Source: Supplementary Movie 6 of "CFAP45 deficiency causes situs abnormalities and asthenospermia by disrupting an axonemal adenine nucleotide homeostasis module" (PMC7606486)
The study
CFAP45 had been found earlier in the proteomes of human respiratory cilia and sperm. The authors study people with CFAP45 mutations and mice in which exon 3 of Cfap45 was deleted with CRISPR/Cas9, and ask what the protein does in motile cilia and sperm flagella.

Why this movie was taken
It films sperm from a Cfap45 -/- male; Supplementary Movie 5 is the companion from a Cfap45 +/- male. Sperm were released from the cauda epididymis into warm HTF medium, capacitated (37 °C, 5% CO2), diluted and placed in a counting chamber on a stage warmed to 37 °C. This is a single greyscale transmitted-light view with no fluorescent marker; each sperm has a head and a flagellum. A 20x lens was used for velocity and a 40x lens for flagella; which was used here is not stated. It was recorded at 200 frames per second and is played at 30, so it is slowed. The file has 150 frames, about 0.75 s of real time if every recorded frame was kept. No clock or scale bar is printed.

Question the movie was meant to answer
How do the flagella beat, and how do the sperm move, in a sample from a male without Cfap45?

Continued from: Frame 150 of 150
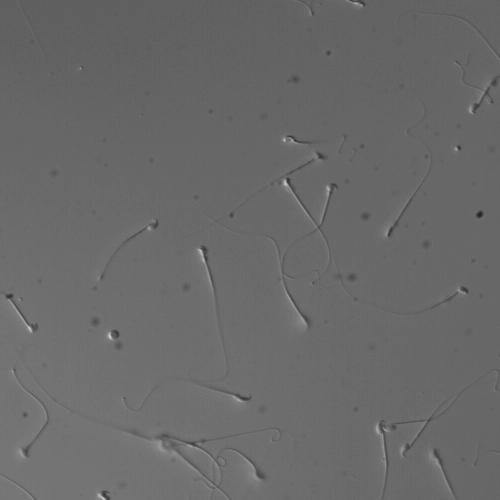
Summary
A mouse sperm swims when ATP-powered dyneins slide neighbouring doublet microtubules, first on one side of the axoneme and then the other, and the resulting bends travel tipward. These Cfap45 -/- sperm build full-length flagella, and about nine of roughly two dozen visibly beat. Times assume no frames were dropped. The central cell shows the machinery best. Its first bend leaves the proximal tail by 0.05 s, and opposite basal bends begin near 0.10, 0.49 and probably 0.74 s, giving about 1.5 Hz. It holds its looped pose for long stretches, then straightens quickly at 0.32-0.38 and 0.70-0.73 s, thrusting the head forward, but much of the first gain is lost between. It ends roughly two head lengths ahead of its start. The S-shaped sperm runs a bend off its tip every 0.25 s with its head almost fixed. Three cells beat or nod at about 17-20 Hz with little displacement: the attached-looking sperm, one at the left edge and one in the upper tangle. The lower-left cell mainly swings, and the lower-edge cell alternates small gains and losses. Most others hold their curvature throughout.

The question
The movie answers it partly. Without CFAP45, some flagella still form, reverse and propagate bends (central cell, frames 5-26 and 98-150; S-shaped cell, near frames 40-47, 90-97 and 141-147). Beating is uneven: slow with deep bends in the central cell, distal in the S-shaped one, fast but small in three, absent in most. Movement is mostly head swinging and short back-and-forth shifts; clear thrust appears only around frames 65-76 and 141-147, and no cell swims steadily. In the heterozygous companion movie, all four sperm in view beat throughout with large bends, one at about 13 Hz, and sweep their heads through wide arcs. The contrast supports poor motility without CFAP45. It rests on one field and a few control cells, and this field is more crowded, so adhesion, tangling, death and handling could contribute; 0.75 s covers only about one cycle of the slowest cell.

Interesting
1. The S-shaped cell beats distally at about 4 Hz while its proximal curve stays in place, only opening and tightening slightly. Hyperactivated mouse sperm beat near this rate (3.7 Hz, PMC4354980), so the rate itself may be normal. Proximal dyneins may be stalled or the region stiffened, or the head and midpiece may be stuck. The pattern is fairly certain, its cause is not. Filming on non-adhesive surfaces, then reactivating demembranated sperm with defined ATP and ADP, would separate these.

2. The upper-group cell swings widely early, but from frame 72 to 150 its angle at the end of the midpiece barely changes while its far tail still moves. The lower-left cell keeps a similar angle to the end. Loss of CFAP52, a partner of CFAP45, lowers CFAP45 and disorganises the midpiece-principal piece junction in mouse sperm (PMC10319328), so a weak junction is possible. But heterozygous sperm in the companion movie also kink there, briefly, as they beat. What may differ is that the angle persists here. Isolated cells of both genotypes would test it.

3. Rates differ greatly within one sample, from 1.5 Hz to about 20 Hz. Published mouse sperm average about 7-9 Hz when tethered or activated (PMC8159377, PMC4354980). Fast switching in some cells argues against a uniform failure of the motors; the deficit may lie in building and passing on large bends, or energy supply, capacitation and viability may vary between cells. The spread is fairly certain, the explanation is a guess. Three-dimensional tracking with viability and ATP reporters would help.

